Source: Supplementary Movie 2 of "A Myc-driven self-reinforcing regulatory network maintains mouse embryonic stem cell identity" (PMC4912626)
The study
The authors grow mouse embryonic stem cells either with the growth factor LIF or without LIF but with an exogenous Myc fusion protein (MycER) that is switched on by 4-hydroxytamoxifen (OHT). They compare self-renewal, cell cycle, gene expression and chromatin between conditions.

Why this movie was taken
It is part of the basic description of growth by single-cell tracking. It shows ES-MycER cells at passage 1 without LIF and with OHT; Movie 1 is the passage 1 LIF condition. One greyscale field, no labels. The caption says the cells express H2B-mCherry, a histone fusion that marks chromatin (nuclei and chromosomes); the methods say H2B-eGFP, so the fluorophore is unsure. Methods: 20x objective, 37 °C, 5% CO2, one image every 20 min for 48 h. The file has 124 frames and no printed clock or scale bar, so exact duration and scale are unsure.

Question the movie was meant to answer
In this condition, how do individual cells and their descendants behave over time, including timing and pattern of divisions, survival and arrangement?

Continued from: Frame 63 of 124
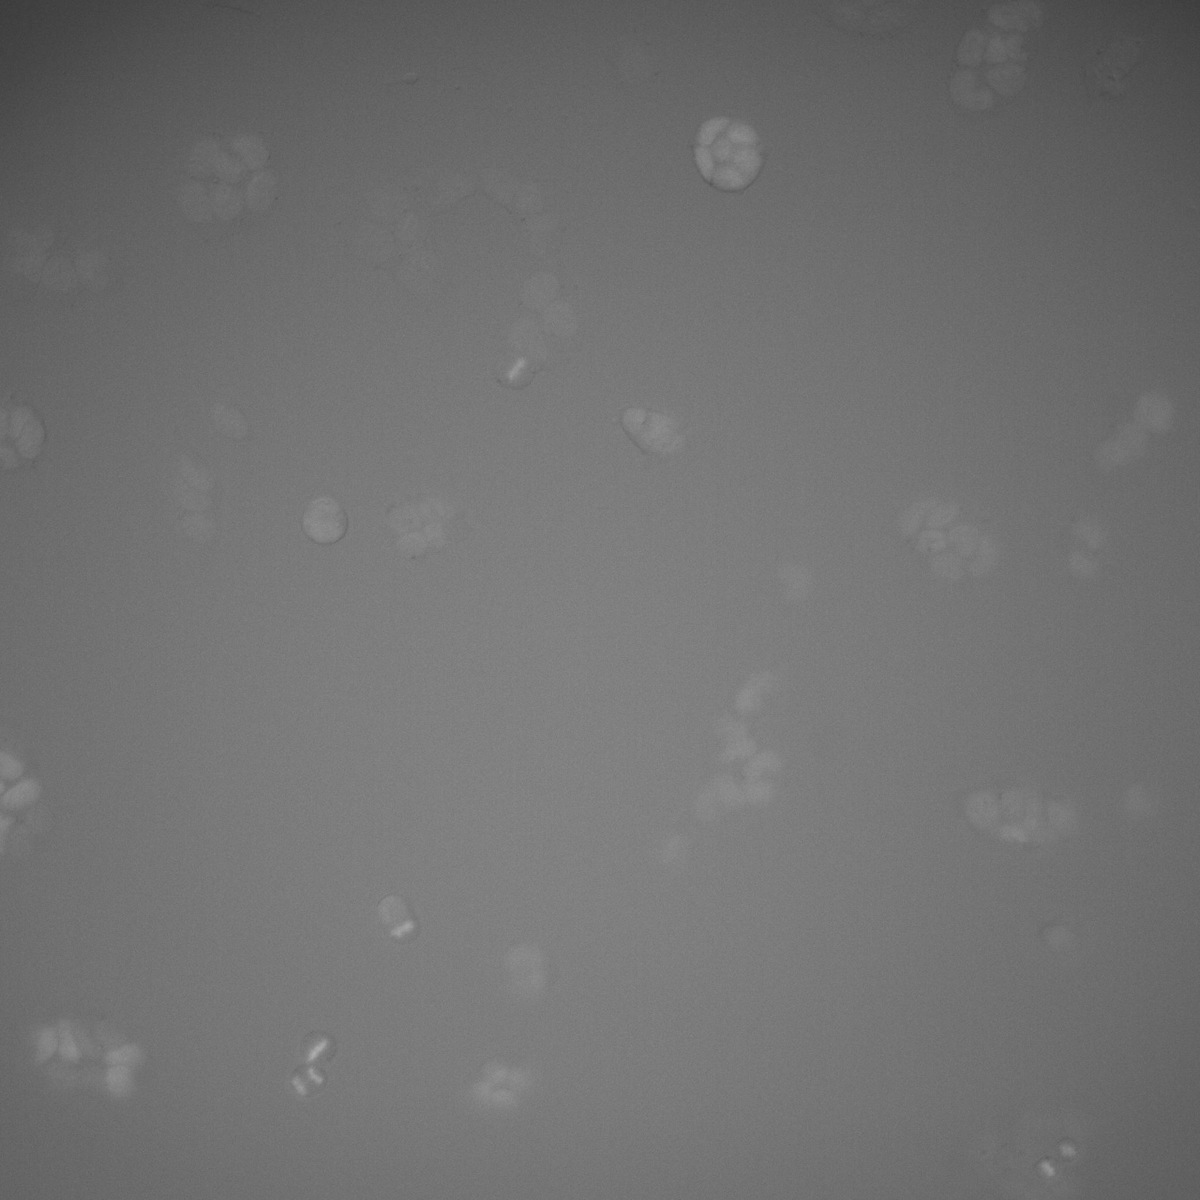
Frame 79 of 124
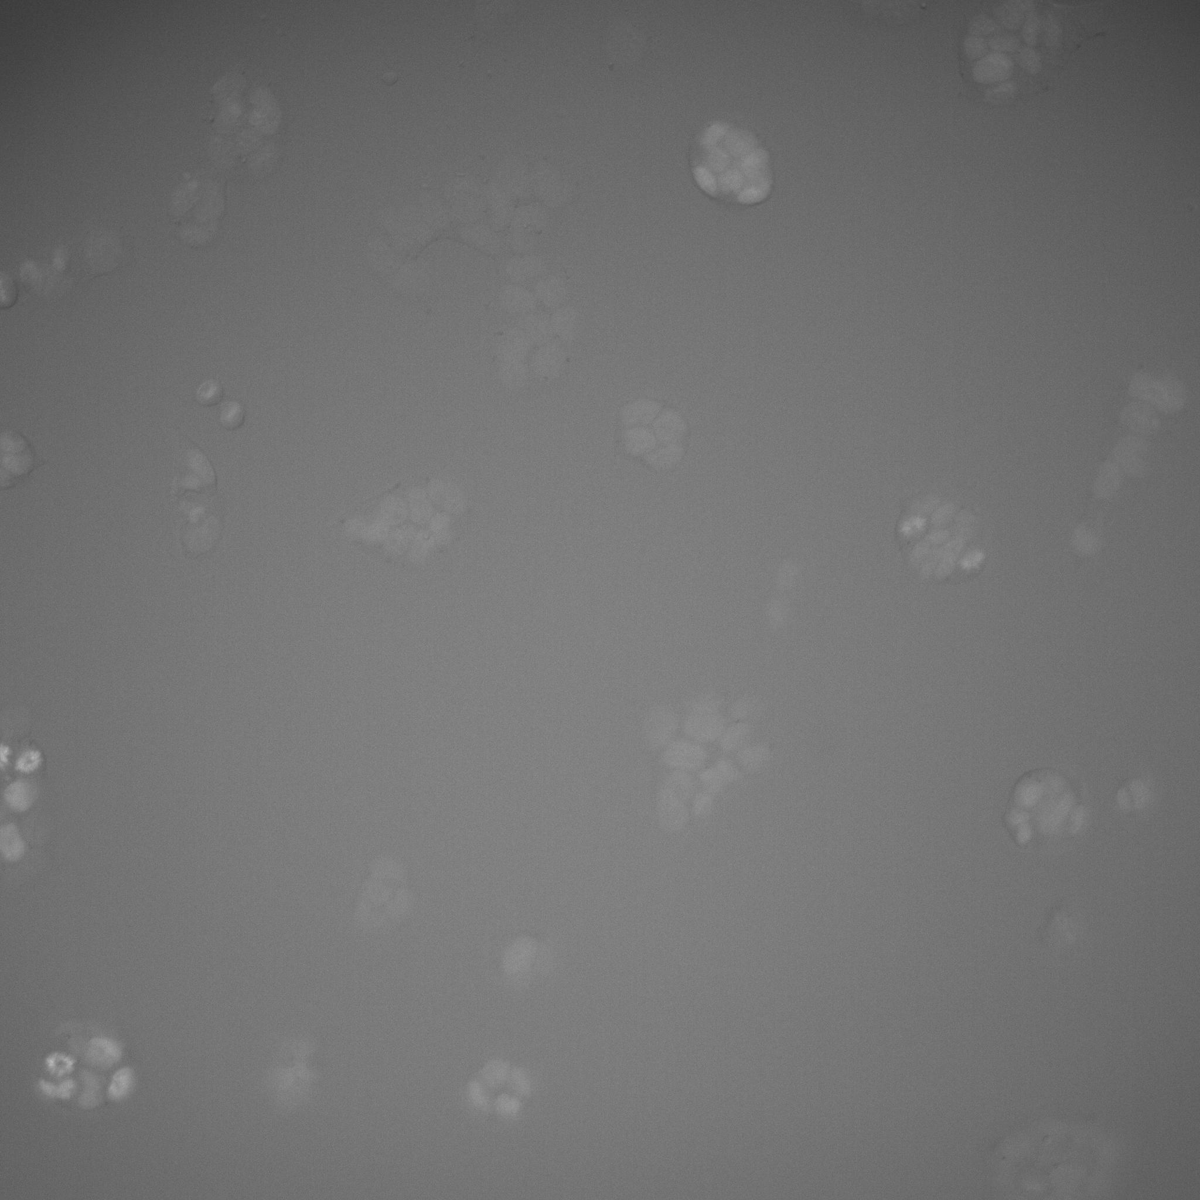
Early-starting lineages have gone through a third filmed round of division, on a regular schedule. In the upper-central row, the last of the four granddaughters of the frame 9 founder divide early in this interval, all four within about an hour and 9-10 h after their birth; the separated lower pair's daughters do the same. The row has joined two neighbouring families, which also divide, so this broad colony descends from at least three founders. Cells divide in the central, right-hand, upper-left and top-right colonies too, and ring-shaped chromatin in two left-hand groups is probably prometaphase or plates seen end-on.

Cells standing alone keep similar time. One right of centre and one on the left each leave two daughters about 10 h after their own births, so isolation from neighbours does not visibly slow the cycle. A dim group at lower right has not divided again, but was born only about 9 h ago.

Colonies also reorganise. The leftmost compact doublet's remaining cell divides and its cells join the neighbouring cluster within about an hour, and the bottom-left groups draw into one mound. Conversely, the upper-left cluster separates into two after mitosis, probably as rounding competes with cadherin contacts. A small bright body near it may be a dead-cell fragment. Sustained cycling increasingly fits MycER support, but without an OHT-free control it cannot prove it.

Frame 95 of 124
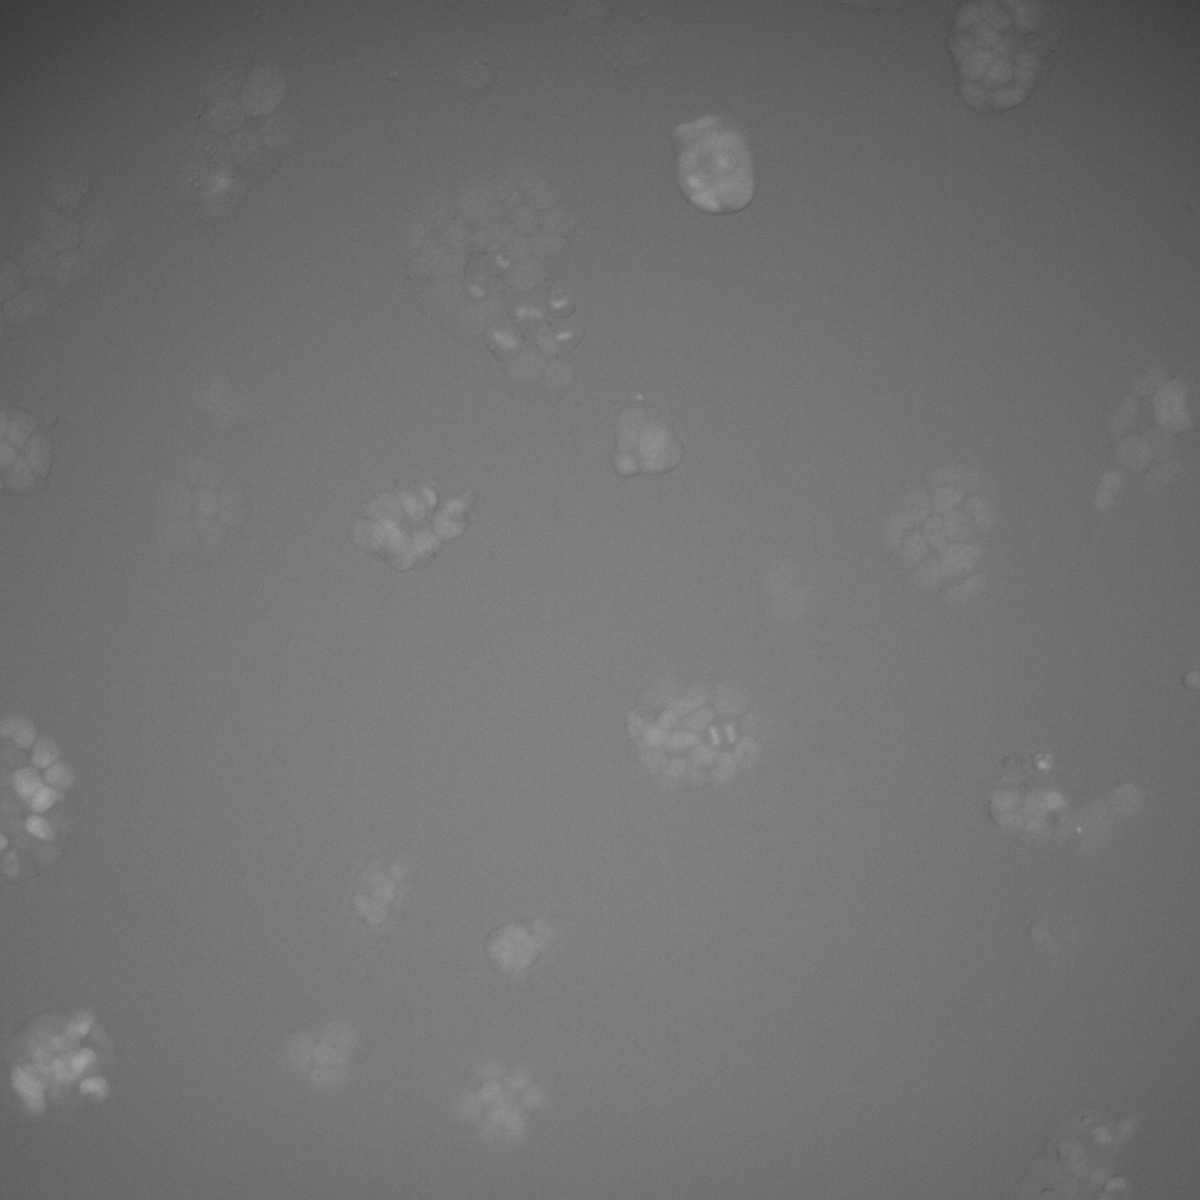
Proliferation continues inside the colonies, and the broad upper-central one now divides in a burst. Within about an hour, around six of its cells condense and align chromatin, mostly in its lower half, while many neighbours stay in interphase. The lower half descends from one founder and last divided 9-10 h ago, so this is probably its fourth filmed round. The upper arm, whose cells rounded up and divided about 3 h earlier, comes from a different founder that also started later; the offset therefore largely reflects separate families that fused, each keeping its own phase. The chromatin rings on the left did lead into mitosis: plates and separating chromatin follow within about an hour, then extra interphase nuclei. The central lower colony now holds an anaphase, and the dim lower-right group at last divides.

The compact top colony becomes irregular during mitosis and rounds up again about an hour later, so its adhesion recovers quickly.

Loss is now more likely: small dense bodies appear between one frame and the next on the rim of the lower-right colony and persist for at least 100 min without forming daughters, probably a cell fragmenting by apoptosis, although its death is not clearly seen. Proliferation still far exceeds loss, consistent with MycER support.

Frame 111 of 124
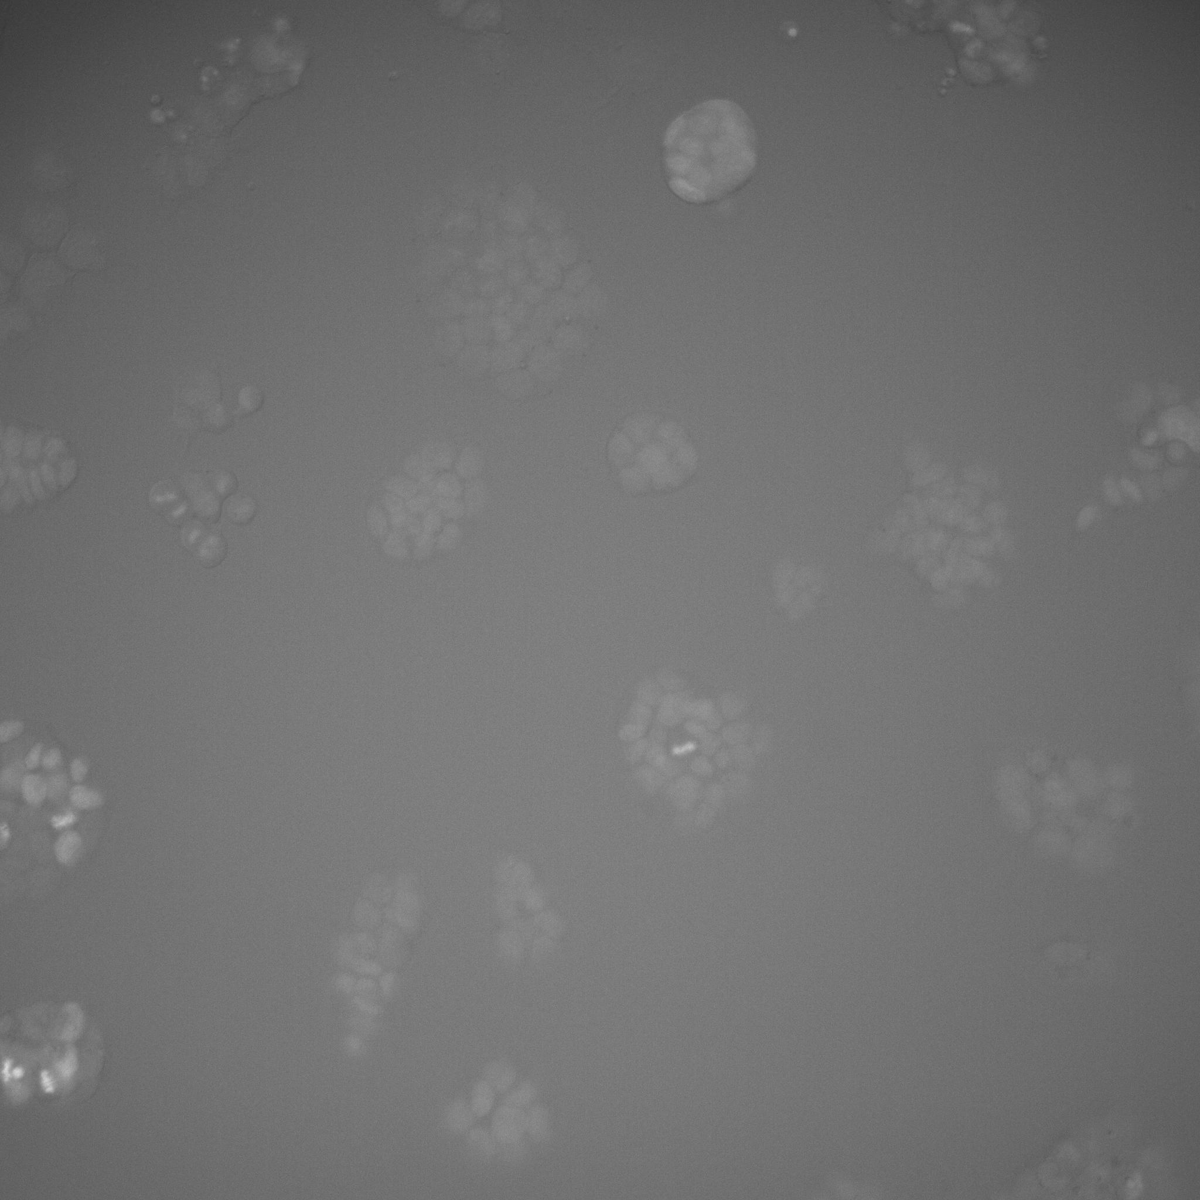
Mitosis sweeps through individual colonies at different times, so cycling remains locally coordinated but not population-wide. In the broad upper-central colony, condensed chromatin appears along the left flank about an hour after the lower-half burst; this flank probably belongs to the third founder family, which last divided about 10 h before. The whole colony then returns to interphase and stays quiet for hours. Several rim cells of the left-edge colony condense together later, and within an hour smaller, probably daughter, nuclei lie there. The right-hand colony divides in its own burst, and both cells of its small neighbouring pair divide.

A lower-left cluster divides repeatedly, moves toward the colony above and joins it as a column. The paired left-hand groups first join, then loosen into rounded cells holding plates and separating chromatin, consistent with mitotic rounding weakening contacts.

The upper-left colony takes a different course. Several of its roughly ten large, flat nuclei enter mitosis, then the colony contracts, and within about an hour dense round bodies and blebs cover it while fewer intact nuclei can be made out. This is probably apoptosis of several cells, perhaps after failed mitoses. A few bodies also lie beside the top-right colony, and those beside the lower-right colony fade. Elsewhere proliferation clearly dominates.

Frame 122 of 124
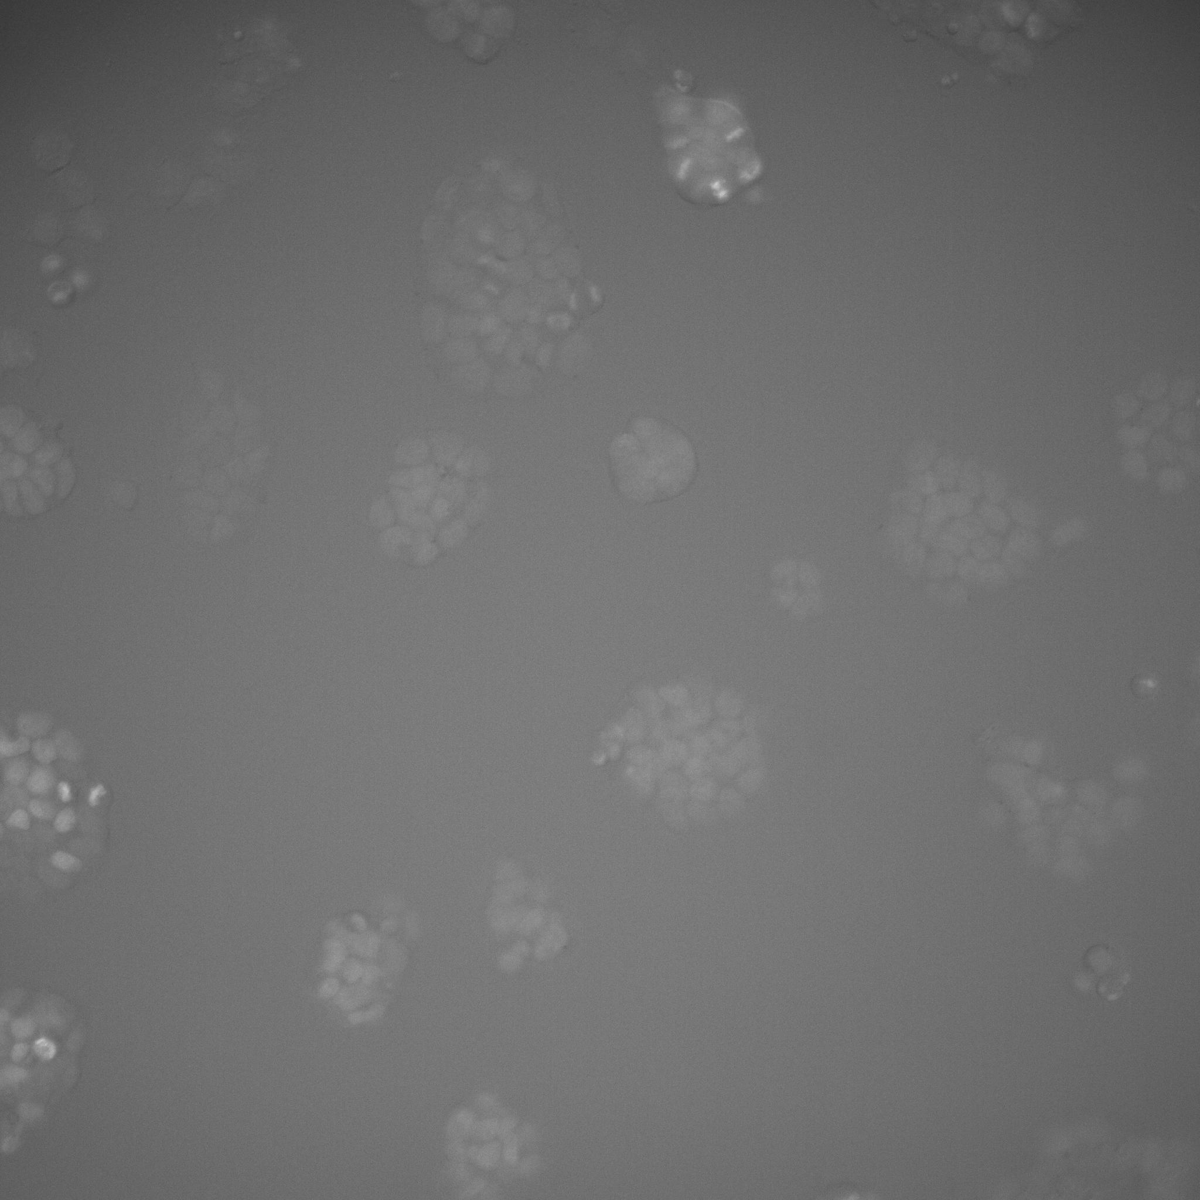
The dividing programme is still running late in the film. Over about 3 h 40 min, the compact top colony goes from nearly all interphase to a burst, with several cells now holding plates or condensed chromatin together, and its smooth outline turns irregular. The upper-central colony re-enters mitosis in its earlier order: cells at the upper right first, then the lower part and rim, about 9-10 h after their previous bursts, so the fused families still keep separate phases. In the left-edge colony a condensed bar becomes two separated masses within one frame. The bottom-centre and lower-right colonies also divide.

The central lower colony returns to interphase and rounds up. The loosened left-hand cells rejoin as a flat column, the lower-left column shortens into a mound, and the right-edge cluster compacts, so adhesion recovers after mitosis. The lower-right colony instead opens out.

Loss is real but local. As the round bodies at upper left clear, that colony's nuclear signal falls to about a quarter while other colonies hold or grow; few intact nuclei remain, although focus may add to the drop. The small lower-right group sheds tiny bodies, and an intensely condensed body beside the bottom-left colony, probably a dead cell, persists for over an hour and then goes. Continued division fits MycER support, but does not establish preserved pluripotency.

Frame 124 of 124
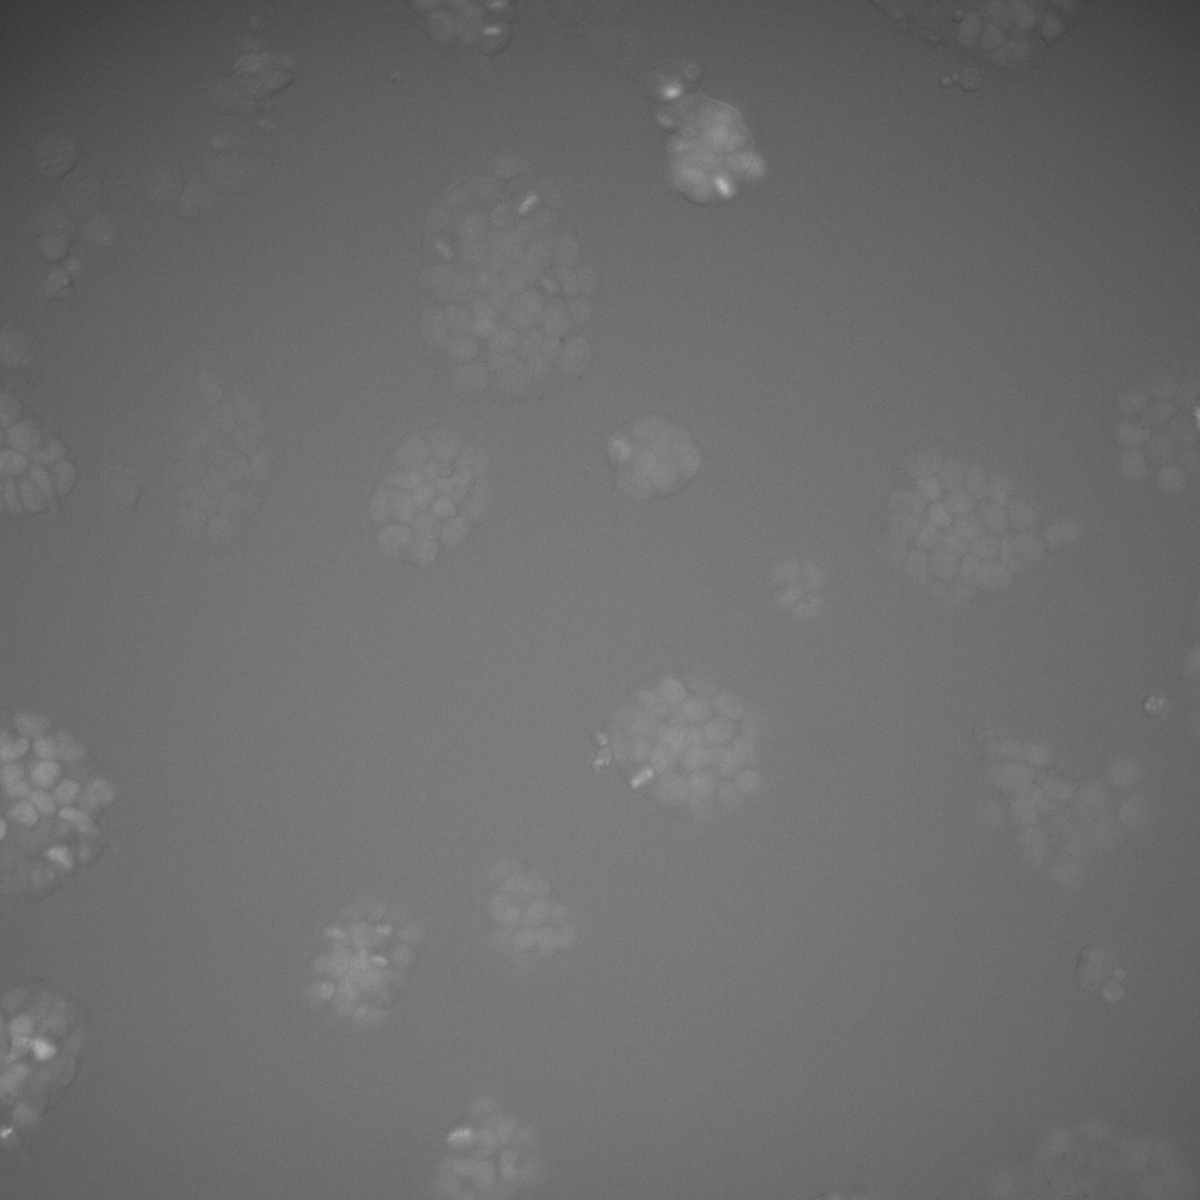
The ES-MycER cells are still dividing when the film ends. Most of the compact top colony's burst finishes within about 40 min: its plates and condensed chromatin give way largely to diffuse interphase nuclei, leaving one clear plate and a condensed body in a cell on top. At the left edge, the separated chromatin rounds into interphase nuclei within one frame. The upper-central colony's rim plates also resolve as new plates form in its upper arm and left flank, so its founder families remain offset. New condensed bars appear in the central lower and lower-left colonies, and paired bars at the top edge suggest anaphase.

Small bodies beside the central lower colony separate from its rim, probably as apoptotic debris. A bright ring in the bottom-left colony becomes a compact mass, either mitotic or dying. The upper-left colony does not recover: only a few faint nuclei remain.

Overall, founders made growing colonies through asynchronous divisions that stayed coordinated within families, with loss concentrated in one colony and scattered fragments elsewhere. That is compatible with active MycER, but pluripotency and dependence on OHT remain untested here.

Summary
Without LIF, the ES-MycER cells kept cycling and built colonies throughout the film, about 41 h if frames are 20 min apart. OHT-activated MycER is expected to sustain Myc-dependent growth and cell-cycle genes. The roughly 30 visible founders or small groups were mostly rounded single cells, with one already in metaphase. Most had divided by about 8 h (frame 24). Early lineages divided again near 12 h (frames 37-39), a third time near 21-22 h (frames 63-67) and probably a fourth near 30-32 h (frames 91-97). Tracked cycles were mostly 9-12 h, and about 13-15 h in a few slower cells. Chromatin usually went from plate to separated daughters within 20-40 min, so differences arose mainly in interphase and in when each founder started.

By 21 h (frame 63), groups of four to eight cells were common. By 37-41 h, many colonies held tens of nuclei, although some stayed much smaller. Cells spread, rejoined and compacted, probably through cadherin adhesion, and neighbouring families fused. Death was limited overall but severe in the upper-left colony, which contracted into round bodies from frame 105 and had lost most of its nuclear signal by the end.

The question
The movie answers much of this. Cells divide repeatedly; timing is close within families and staggered between them (frames 37, 66, 95). Isolated cells keep similar cycles of about 10 h. Progeny mostly form cohesive colonies of varied shape. Most lineages survive, with one colony failing and fragments near several others.

Fusion, overlapping nuclei and focus prevent complete tracking after about 25 h, and losses inside mounds could be missed. This film alone cannot show that MycER is required: that needs cells without LIF or OHT. In Movie 1, with LIF, nuclear area grew about ninefold against about fivefold here, but starting density and colony flattening differ, so this is only a hint. Fast cycling does not establish pluripotency: ES cells released from 2i and LIF into differentiation shortened their cycle from about 13 to 10.5 h [PMC6541595].

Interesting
Sisters and cousins kept the same beat for two or three generations, even when separated, as in the lower pair. Confidence is high for the timing in the few lineages tracked. Inherited cell size and cycle speed, proposed from ES-cell and cancer lineages [PMC7018508], could explain it; whether MycER level contributes is a guess. A FUCCI reporter with MycER measurement in tracked sisters would test this.

The broad upper-central colony arose from at least three founders, and its parts divided about 3 h apart, then again in turn a cycle later. Fused colonies may thus look clonal yet be polyclonal, which matters for clonal assays. Mixing differently labelled cells, with and without E-cadherin blockade, would test both origin and adhesion.

The upper-left colony, with large, flat nuclei, entered several mitoses before it fragmented. The loss is clear; its cause is not. Mitotic failure, differentiation, low MycER activity or Myc-driven apoptosis could each contribute. A caspase reporter with MycER and Nanog staining would help separate these.

